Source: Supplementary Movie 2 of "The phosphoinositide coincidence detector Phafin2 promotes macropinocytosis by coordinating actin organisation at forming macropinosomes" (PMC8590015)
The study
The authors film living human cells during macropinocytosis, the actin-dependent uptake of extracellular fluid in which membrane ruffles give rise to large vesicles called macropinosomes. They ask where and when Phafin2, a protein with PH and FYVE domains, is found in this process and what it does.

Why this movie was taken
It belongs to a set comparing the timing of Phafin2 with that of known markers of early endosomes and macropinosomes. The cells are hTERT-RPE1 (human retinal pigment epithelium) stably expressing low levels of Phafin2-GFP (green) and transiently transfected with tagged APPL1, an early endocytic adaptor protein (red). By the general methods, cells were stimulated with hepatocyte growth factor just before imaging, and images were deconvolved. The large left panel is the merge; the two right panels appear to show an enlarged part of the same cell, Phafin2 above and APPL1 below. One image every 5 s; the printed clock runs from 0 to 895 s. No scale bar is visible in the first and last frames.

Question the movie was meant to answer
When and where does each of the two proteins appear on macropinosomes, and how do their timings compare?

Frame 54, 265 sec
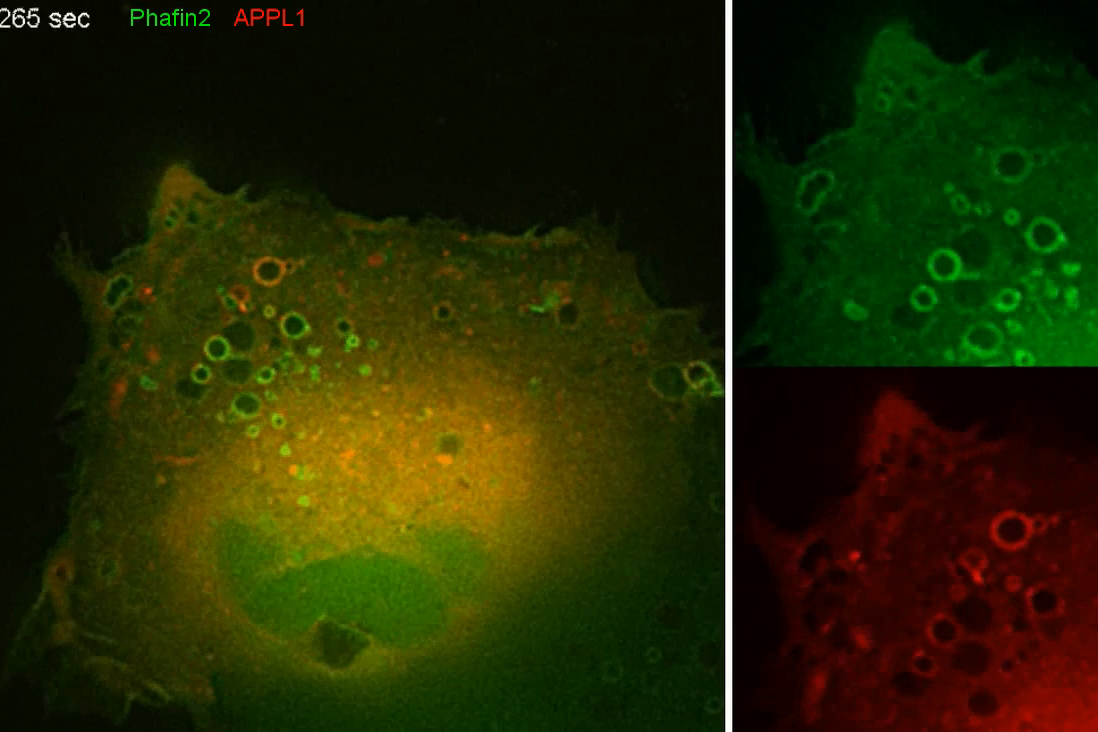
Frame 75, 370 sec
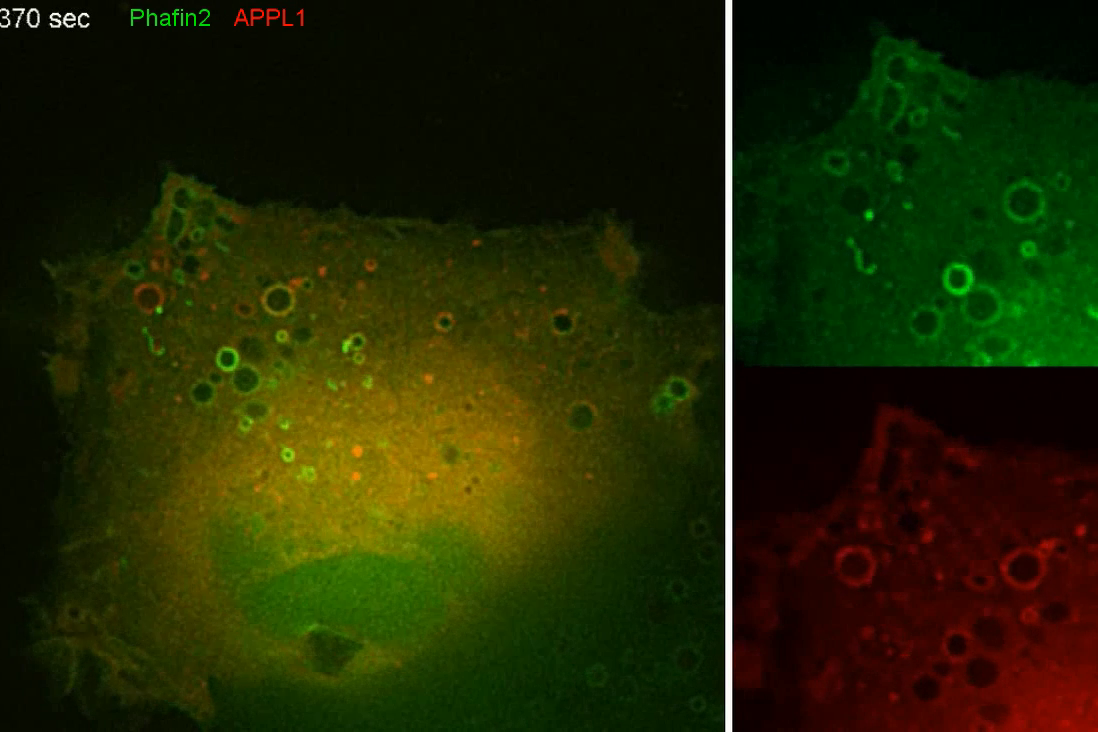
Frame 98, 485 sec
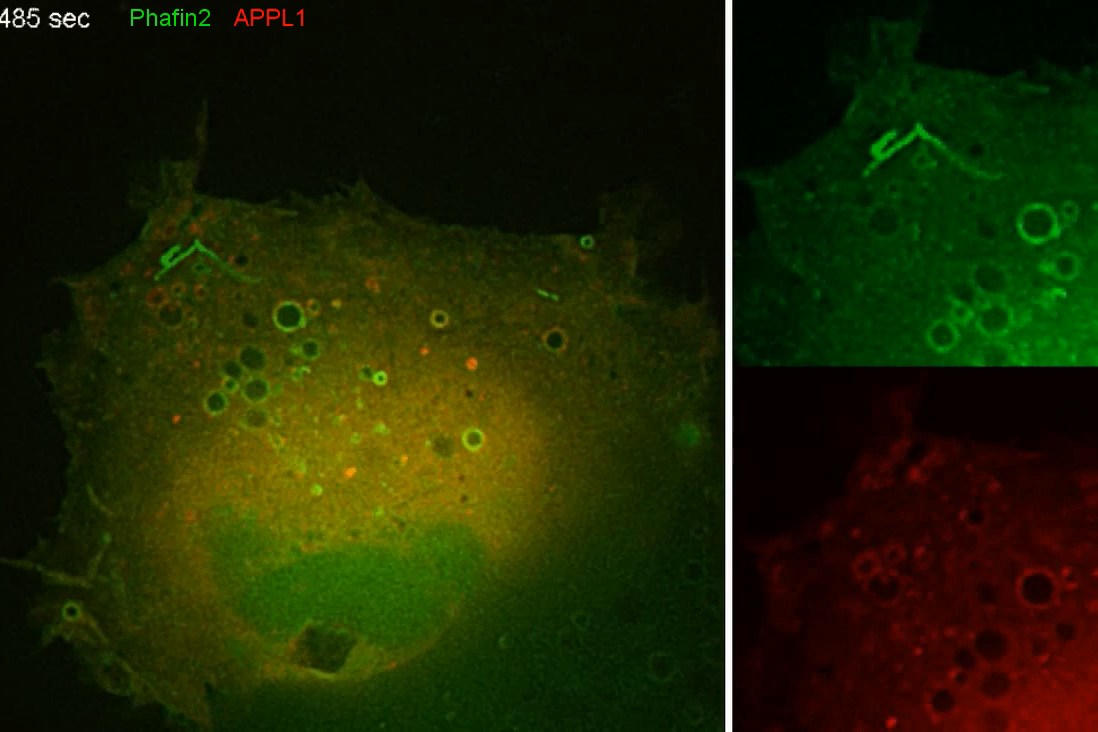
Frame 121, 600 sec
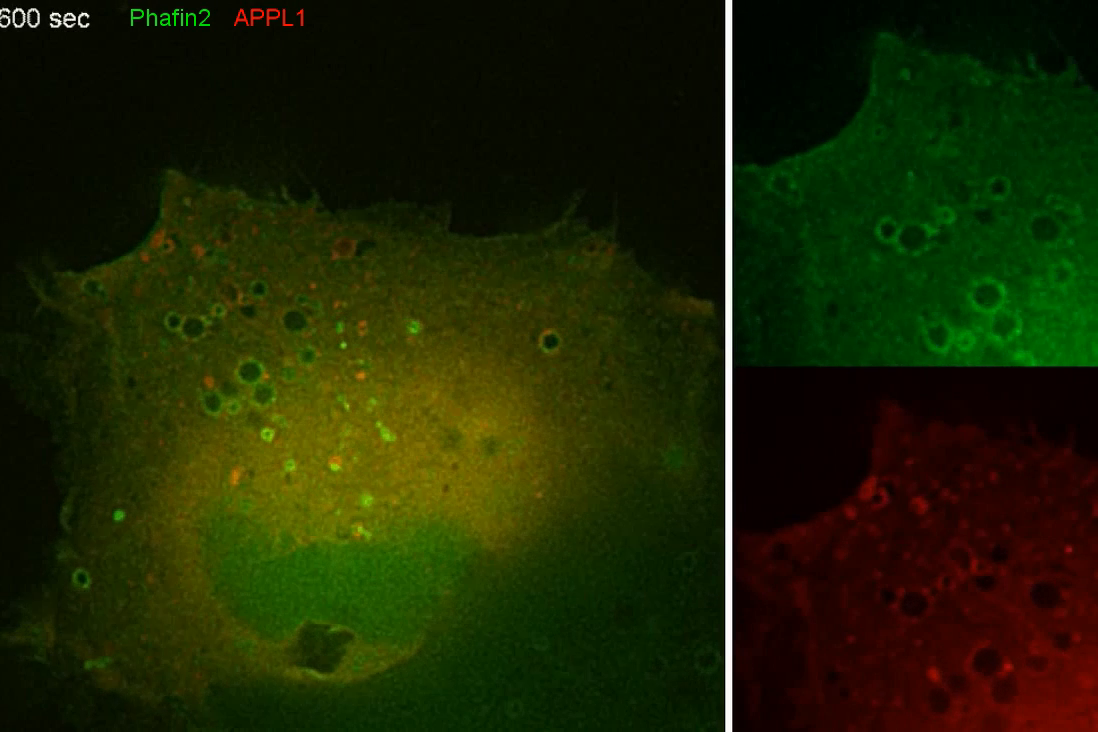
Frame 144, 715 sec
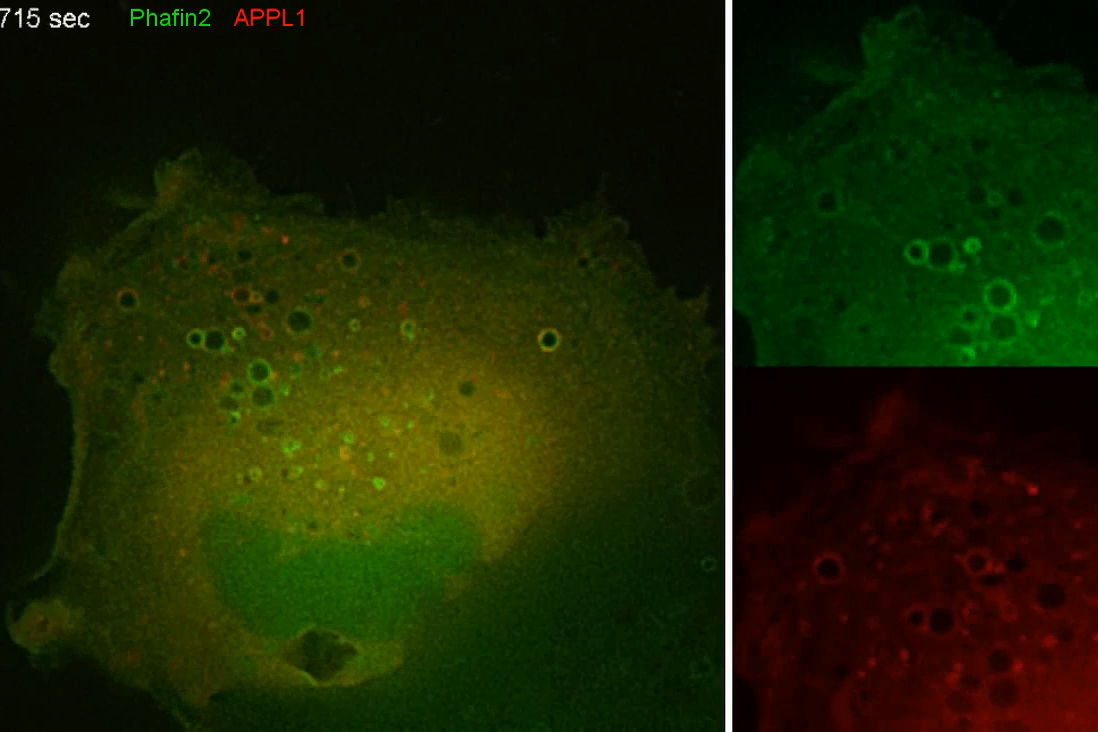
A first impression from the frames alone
An old macropinosome that lost its late Phafin2 coat appears to regain it about five minutes later. Frames: the fused vesicle loses Phafin2 between 180 and 200 s. A bare or faint lumen can be followed in the same cluster from 230 to 510 s. From about 535 s a lumen of similar size and place carries a Phafin2 ring, strong by 585-610 s and still present at about 690-715 s, with little APPL1. The notes treat late Phafin2 loss as the end of the sequence. Inference: the PI3P-like cue may come in more than one late wave, through renewed Vps34 activity, falling phosphatase activity, or fusion with PI3P-rich endosomes. Main weakness: the lumen is faint at about 355-430 s, so focus or identity could have changed.

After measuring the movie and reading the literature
Ageing macropinosomes seem to regain a Phafin2 coat
In one filmed human cell, five of the seven large fluid-filled vesicles that I followed lost their endosome-stage coat of the protein Phafin2, looked bare for about one and a half to four minutes, and then slowly gained a weaker coat; nobody has yet shown why, or that other cells do it.

The tests that would settle this, volumetric imaging, a second cell and a PtdIns3P probe or Vps34 inhibitor applied late, cannot be run on these films. What follows rests on one cell in one optical plane.

In that cell, five of seven large macropinosomes lose a strong Phafin2 coat, look bare for about 1.5-4 minutes, and gain a weaker one. The vesicle the first reader noticed is one of them: its rim is 68% above cytoplasm at 155 s, at background from 240 to 465 s, and 37% above at 605 s. Forward and backward tracks agree. A sixth vesicle loses its coat with an uncertain return; the seventh shows only one weak rise. One vesicle, H, was filmed from birth and shows the burst, APPL1, the second coat, the bare interval and the third coat.

Focus is the serious rival, and part of the evidence favours it. Lumen edges are blurrier when bare in all five, two lumens become oval, and a faint red rim returns with the green in four. Lumen depth, which I first used as the focus control, barely responds to blur, so it cannot exclude mild defocus. The stronger test was to blur coated frames until their edges matched the bare ones. This removes much of the rim, but still leaves about 0.11-0.23 where 0.04-0.09 is observed. The margin is thin for B. The returns are also spread over several minutes, and coated neighbours sit beside bare vesicles. I therefore think the return is real (about 78%), with defocus or deformation probably deepening the gap.

The cause is untested. The paper shows that the second phase needs Vps34 and rises with 2xFYVE (Fig. 3), so renewed PtdIns3P is a natural inference; fusion with PtdIns3P-rich endosomes or renewed PtdIns4P remain possible. All five vesicles are smaller when re-coated, by 14-27% in diameter, too little to concentrate a residual coat to that level.

The source calls Phafin2 biphasic. Its time courses in Figs 1-4 end by 200-250 s, before the late loss, and I found no mention of a return in the text and supplement passages searched. The nearest opened precedent is the worm phagosome, where PtdIns3P falls and returns weaker after a gap. What is left as new is such a return on human macropinosomes, seen with Phafin2. None of five other movies could test it: four are too short and one is too sparse.

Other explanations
1. Focus or vesicle deformation. Seen: wider red edges when bare in all five, oval lumens in A and B. Simulated blur removes roughly 40-65% of the re-coated rim at the bare edge width, yet the observed rim is lower still. A 2D Gaussian is only a stand-in for real defocus. About 15% as the whole cause, and a likely contributor to the depth of the gap.

2. Identity swap. Against: small steps, backward tracks agree. About 3%.

3. Shrinkage concentrating residual Phafin2. Diameter falls about 14-27%, area at most about 1.9-fold, rim excess rises about 4-9-fold. About 4% as the whole cause.

Causes, if the return is real:
4. Repeated fusion with PtdIns3P-rich endosomes: bright small endosomes touch F and H, but the rise is slow and uniform. About 20%.
5. Renewed PtdIns4P through the PH domain: the paper's PtdIns4P probe stays low up to 200 s (Fig. 4d), and a PH-dead mutant keeps the second phase (Fig. 3d); later times untested. About 12%.
6. Deconvolution overshoot: dark bare lumens show no rim. About 1%.

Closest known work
Nearest: PMC3260314 (opened, passages). C. elegans phagosomes show a first PtdIns3P wave of about 15 min, a gap of about 10 min, then a weaker second wave; VPS-34 is needed for it. Same: coat, gap, weaker return on one compartment. Differs: worm phagosomes and a 2xFYVE lipid probe; here human macropinosomes and Phafin2, a gap of about 1.5-4 min, and an extra burst at birth. Left as new: such a return on a human macropinosome, seen with Phafin2; the lipid is not shown.
PMC8590015 (source, opened): two phases, tracks of 200-250 s.
PMC8325962 (opened, passages): same probe and cells with JIP4; no late return in the passages returned.
PMC10309190 (opened, passages): Dictyostelium phagosomes, PtdIns3P then PtdIns(3,5)P2, partial drop of 2xFYVE; no return in those passages.
PMC9203271 (not opened): ion-driven macropinosome shrinkage.
PMC3260311 (not opened): commentary on the worm waves.

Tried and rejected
Radial-profile rim: confounded by oval lumens, replaced by segmented shells. Matched lumen depth as a focus control: kept as a number but now judged weak, because blur hardly changes depth. Its p values are dropped from the argument, since frames are autocorrelated. Red edge sharpness: partly confounded by the APPL1 rim, but F, almost without that rim, also has wider edges when bare (3.25 vs 2.12 px), so it counts against. Automated census: too many shallow false candidates for a rate. D, E and K not counted. A before frame 17 invalid because of the fusion. Bleed-through: red excess -0.11 to -0.12 on the green burst at frames 24-26, but +0.38 at frame 22 where the APPL1-positive ruffle overlaps. Movie 9 not decidable. A first combined test returned no output and was rerun in parts.

